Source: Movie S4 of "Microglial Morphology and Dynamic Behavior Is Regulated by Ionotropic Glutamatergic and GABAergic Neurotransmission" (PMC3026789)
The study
The authors use live time-lapse confocal imaging of flat-mounted mouse retinal explants to ask whether signals from surrounding cells influence the shape and process movements of "resting" microglia. They superfuse transmitter agonists and antagonists, and drugs acting on ATP signalling.

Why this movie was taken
It is the example recording for added extracellular ATP. It shows one microglia cell in an explant from a 3 to 8 week-old CX3CR1+/GFP mouse, in which microglia carry GFP. The single panel is shown in inverted grey, so GFP signal is dark on white. Each frame is a merged confocal Z-stack, taken 10 s apart at 32°C. Labels mark the bath: "Baseline" is oxygenated Ringer's solution and "ATP" is Ringer's with 1 mM ATP; the caption also mentions a "wash" in Ringer's. The printed clock reads 0 s in the first frame and 590 s, still labelled ATP, in the last usable frame; how this fits 103 frames at 10 s is unclear. No scale bar is visible.

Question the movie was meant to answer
Does the cell's shape, extent, branching or process movement differ between bath conditions, and if so, how and when?

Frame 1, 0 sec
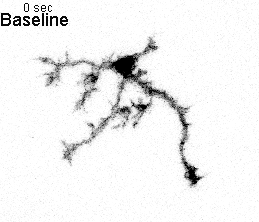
This is a resident immune cell of the retina, a microglia cell, in its ramified "resting" form. It has a compact soma and a few long primary processes that divide into finer twigs, with GFP from the CX3CR1 locus filling the cytoplasm and so outlining them. In retina and brain, such cells usually hold the soma still while actin-driven extension and retraction of the processes sample nearby neurons, glia and synapses. Extracellular ATP, released by active or injured cells, is one signal known to influence this behaviour, through purinergic receptors on microglia such as P2Y12 and also indirectly through neighbouring cells. Bath ATP at 1 mM is a strong stimulus without a point source, so it tests whether the cell changes its overall arbor and motility rather than aiming at one target.

At baseline the cell already looks ramified, not amoeboid. About four main processes leave the small soma and reach unequal distances, and several end in frayed or swollen tips with short filopodia-like spikes, probably sites of active probing. Some side tufts appear detached, most likely because their connecting necks are too thin or dim to resolve. One frame cannot show motility; it gives the reference for extent and branching.

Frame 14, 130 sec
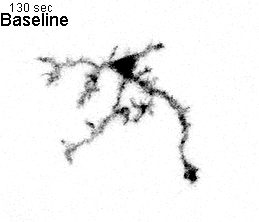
The microglia cell is surveying without added ATP: it remodels its fine twigs within tens of seconds while the soma and main arbor hold still. Local actin assembly and disassembly probably drive this, with gains and losses roughly balanced, since the primary processes keep their courses and overall reach.

Beside the soma, a short bristle lengthens into a slender twig between about 20 and 60 s and then persists. The short process on the opposite side trades its forked tip for a single tip reaching further out. At the base of the thickest process, a stubby protrusion shrinks by about 40–60 s, then a thin branched twig grows there by 110–130 s. Other ends lose spikes, including the swollen tip of the longest process. A tuft between two main processes briefly looks ring-like around 60–90 s and then opens, perhaps a curling twig; engulfment cannot be concluded. Any ATP effect must therefore exceed this ongoing, locally uncoordinated turnover.

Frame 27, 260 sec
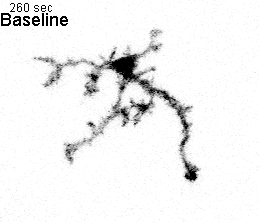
The microglia cell keeps surveying in plain Ringer's by trading one twig for another, while its soma and main processes hold their courses. On the short process, a bud appears near the tip by about 170 s and becomes a side branch by 200 s, ending in a faint, spread tip at 260 s. Over the same period, the tuft hanging from the opposite process loses its trailing end, which thins by 200–220 s and has gone by 260 s. Local actin growth at one site and withdrawal at another would explain this, with no common direction.

The bristle beside the soma shortens to a stub by about 190–220 s and is back by 250 s, so one site can probe repeatedly. The twig at the base of the thickest process loses its fork and ends as a longer, single filament with a small knob. Nearby, the tuft under that process stays joined to it by a thin neck, while its own spikes come and go. Fine tips from this tuft and its neighbour nearly meet between about 120 and 170 s, then separate.

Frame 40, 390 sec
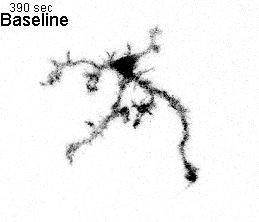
The microglia cell, still without added ATP, keeps redistributing its fine probes around a stable soma and main arbor. One tuft beneath the soma sends a thin twig back toward the cell body by 300 s. At 320–350 s its end is a small knob with a barely visible stalk. It fades by 370 s and is gone at 390 s, so this was probably a brief probe that withdrew, although movement out of the imaged depth or a thinning neck could contribute.

Other sites change independently. The farthest tip of the process on one side of the soma withdraws from about 280–300 s, while its lower branch keeps a fine end point and a spike on its shaft rises, sinks and rises again. The tuft hanging from that process opens into a ring by 350–370 s. The swollen end of the longest process puts out a filament by 350 s that is longer at 390 s. The twig at the base of the thickest process loses its knob and thins. Local actin turnover probably drives these exchanges, so even a whole tip pulling back falls within baseline behaviour.

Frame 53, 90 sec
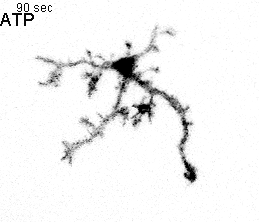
The microglia cell starts to shift from balanced turnover toward net outgrowth, but only about 80–90 s after the clock restarts at 0 s with ATP. Through the first 70 s gains and losses stay at the baseline level; part of this delay is probably the time the bath takes to exchange. Between 80 and 90 s the area newly covered in 10 s jumps about fivefold while losses hardly change. The end of one lower process spreads into several points, the side tuft along its shaft forks on a visible stalk, the tuft hanging from the thickest process sprouts spikes, and loops and knobs rise beside the soma.

Near-simultaneous growth in different directions would fit purinergic signalling driving actin assembly across the arbor, directly or through neighbouring cells. A few earlier changes look like baseline exchange. The filament on the longest process retracts by about 50 s, the ring-shaped tuft fills in by 40 s, and the side twig on the short process began around 410 s, before ATP. The process tip that had withdrawn puts out only a faint thread before ATP; its firm re-extension comes with the others at 70–90 s. The soma and main branches hold still.

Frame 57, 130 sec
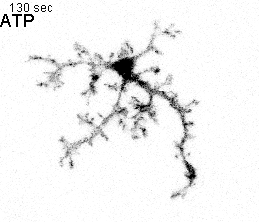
The microglia cell has now moved beyond baseline turnover into net outgrowth across the arbor, which strengthens the earlier tentative reading of an ATP response; the ground enclosed by its tips is already about a fifth larger than at the start of ATP. The swollen end of the longest process sends out a filament by 100 s, at the site and in the direction of the one it withdrew at 50 s, and this lengthens and frays by 130 s. The thickest process gains side twigs from about 100 s, and the lower process extends a new side spike and knob-ended tips. Even the soma edge puts out a broad, faint, ruffle-like protrusion at 120–130 s.

The compact tuft on the thickest process opens into branching twigs as its dense body shrinks, and the soma's dense outline begins to shrink too, so existing cytoplasm and membrane are probably being redistributed into finer probes. Growth points many ways, as expected for bath ATP without a point source. Purinergic receptors probably drive local actin assembly; P2Y12 is a candidate, with ADP from ATP breakdown as its preferred agonist, but relay through neighbouring cells remains possible. The main branches keep their courses.

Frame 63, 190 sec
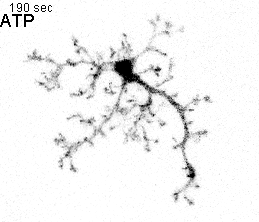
The microglia cell carries its ATP response further, lengthening and branching twigs on nearly every process while the primary branches keep their courses. On the thickest process, two side twigs extend steadily outward, and another near its base lengthens from about 140 s into a thin, curved filament. A side twig of the neighbouring process grows toward that filament and nearly meets it at 180 s, but a gap remains, and outgrowth elsewhere points in many directions. The filament beyond the swollen end gains a second branch by about 150 s.

The soma is now paying for this arbor: its dense body is about a quarter to a third smaller than at baseline, mostly because the side facing one main process empties to a dim web. The dense core of the tuft beside it disperses as its lower end splits into diverging twigs, and the swollen end slims. Bleaching alone would not thin one side of the soma, so material is probably moving into the twigs. The ruffle on the soma narrows into spikes by 180–190 s, with a faint sheet still between them. Losses have risen to match gains by 160–190 s, so total twig length is peaking even as the outer tips still advance.

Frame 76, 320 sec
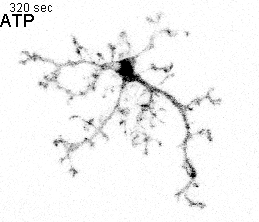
The microglia cell pushes its outer tips a little further under ATP and then stops gaining ground: the area enclosed by its tips levels off by about 280 s, at about one and a half times its baseline value. Growth is now selective, with some probes lengthening while others withdraw. The outer side twig on the thickest process forks by 220–240 s and reaches further. Beyond the swollen end, one filament extends sideways from about 280 s while its sister loses its knobbed tip, and the long process on the other side of the soma pushes its tip outward until about 270 s. There, the branch and the hanging tuft grow arms that nearly close a loop.

The twig from the neighbouring process withdraws by 230 s without joining the curved filament, which also shortens. A knob-ended twig beside the soma elongates until its end overlaps that filament at 220–240 s; merged depths cannot show whether they touch. Beneath the soma, a small tuft condenses into knobs around 230 s, then fades.

The soma keeps shrinking on the same side and rounds up, now at roughly three fifths of its baseline area. Limited membrane and cytoplasm may therefore cap the arbor, though receptor desensitization or ATP breakdown is also possible.

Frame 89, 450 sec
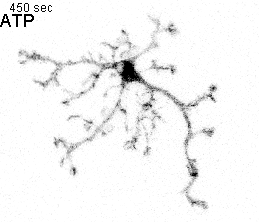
The microglia cell has been holding an expanded arbor since about 280 s and now only remodels it, with fresh outgrowth matched by withdrawal. This is a moving balance, since the area gained and lost every 10 s is still about three to four times the baseline figure. The tall side twig on the process opposite the thickest one goes on shortening and is gone by 430 s, and a fine filament beside the soma disappears between 360 and 390 s. Beyond the swollen end, one branch withdraws, leaving a single kinked filament by 450 s. Two arms that had nearly closed a loop separate by about 440 s, as one turns its tip outward.

Growth continues elsewhere: beneath the soma, the scattered tuft is drawn into long, roughly parallel strands, and a twig above the soma spreads sideways by 430 s. Faint sheets also open and fold, beside the swollen end at 410–420 s and along the lower process at 420–460 s, so broad protrusion accompanies the filaments. The soma has rounded to about half its baseline area, which fits cytoplasm and membrane being held in the arbor. That limited supply could set the balance, but receptor desensitization or ATP breakdown remains possible.

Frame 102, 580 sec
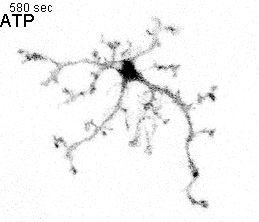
The microglia cell stays at its ATP plateau, holding the expanded arbor while single twigs keep turning over faster than they did in Ringer's. Above the soma, one knob-ended twig shortens from about 490 s as its neighbour thickens and spreads again into a T-shaped tip by 540 s. On the lower process, a long curved side filament withdraws by 540 s and leaves a compact tuft near the shaft. Meanwhile, the tuft beneath the thickest process sends out a knob-ended twig, and a knobbed twig rises from the opposite process by 580 s.

The kinked filament beyond the swollen end and the parallel strands beneath the soma largely keep their reach, so some ATP-era growth lasts for minutes. The soma has stopped shrinking, at about half its baseline area, so the transfer of material outward also seems to have reached a balance. Continued purinergic signalling may sustain this state, but branches once built could also outlast the signal, so persistence alone does not show that the receptors are still active. The swollen end slims to a small knob, perhaps as its cytoplasm redistributes. With ATP still labelled, reversibility is untested here.

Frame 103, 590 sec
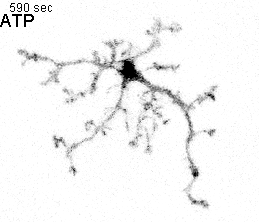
The microglia cell does not visibly change state in these last 10 s: it keeps the enlarged, finely branched arbor it built under ATP, with a small, rounded soma and the primary processes on their courses. The T-shaped twig above the soma loses a thin spike from one arm, and the knob on the neighbouring twig looks more diffuse, but these differences are close to frame-to-frame flicker. On the thickest process, the neck of the outer side tuft, faint a moment earlier, is again nearly continuous, so a tuft can look detached simply because its stalk is near the detection limit.

Over the whole recording, twig turnover was roughly balanced in Ringer's, shifted abruptly to outgrowth at many sites about 80–90 s into ATP, and enlarged the ground enclosed by the tips by about half by 280 s. After that gains and losses balanced again, but at a higher rate, while the soma shrank to about half its dense area. Purinergic signalling probably drives this, directly or through neighbouring cells. One cell cannot separate those routes, and without wash frames reversibility remains unknown.

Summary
This ramified retinal microglia cell samples its surroundings with fine twigs, probably driven by local actin assembly. In Ringer's (0 to 420 s) it traded twigs over tens of seconds, with little net change in the arbor. For about 80 s after the clock restarted with ATP nothing departed from this. Then, between 80 and 90 s, newly covered area jumped about fivefold at many sites. Twigs lengthened and branched in many directions, total twig length peaked near 150–190 s, and the area enclosed by the tips levelled off by about 280 s. From then to 590 s the cell remodelled a larger, finer arbor, with gains and losses balanced but faster than before ATP. The primary processes kept their courses. The soma did not stay the same: it shrank on one side and rounded, to about half its dense area by 450 s.

Purinergic signalling probably tipped the balance from withdrawal toward growth. Limited membrane and cytoplasm, receptor desensitization or ATP breakdown could explain the plateau. The cell did not become amoeboid.

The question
Yes, for Baseline versus ATP in this cell. The area enclosed by the tips was steady in Ringer's (within about 5% of its mean), rose about a fifth by 130 s of ATP and about half by 280 s, and stayed there to 590 s. Total twig length rose by about 60% at its peak and stayed about 35–40% above baseline. Process movement also rose: the area gained plus lost every 10 s went from about 100 to about 360 pixels and stayed there, and it roughly doubled per length of outline. Some of the later excess is flicker of faint twigs, but simulated noise accounts for only about a third of it. So movement returned to balance, not to its baseline rate.

The answer is partial overall. This file holds 43 baseline and 60 ATP frames and no wash, so reversibility is untested here. Other cells of the same study help. A cell switched to NBQX alone lost its fine twigs, so changing solution does not by itself cause outgrowth, and two cells sprouted under ATP with NBQX present, one of them after NBQX had shrunk its arbor. Relay through AMPA/kainate receptors is therefore not required, though other indirect routes remain. The cell given ATP and NBQX together still carried ATP-era branches 540 s into its wash. In brain slices P2Y12 is needed for growth toward an ATP source but not for surveillance or ramification [PMC5783715], so which receptor drives this undirected growth is open.

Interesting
1. The soma loses about half its dense area, the swollen far end more than half its signal and the thickest shaft over two fifths, while the whole cell loses about a fifth. The fall begins with the outgrowth, after 430 s of steady baseline signal. The cell probably spends existing cytoplasm and membrane on its new arbor. Confidence is moderate to high, because focus, saturation in the soma and twigs too faint to register could contribute. Volume imaging with cytosolic and membrane labels would test this.

2. Some outgrowth may reuse primed sites, but not all. The far filament regrew where a baseline filament had withdrawn, and the outer twig on the thickest process rose from a standing spike. The second long twig there emerged beside a baseline spike that stayed short and later vanished. Confidence is low. Mapping spikes before ATP in many cells against randomized positions would test this.

3. Many ATP-era twigs end in knobs, with fewer tapered spikes, and faint sheets open briefly along shafts and beside the soma. Knobs could be slowed growth fronts, folded sheets or enlarged sensing tips. Confidence is moderate for the shapes and low for the meaning. An actin reporter with tip tracking, with and without P2Y12 block, would separate these.

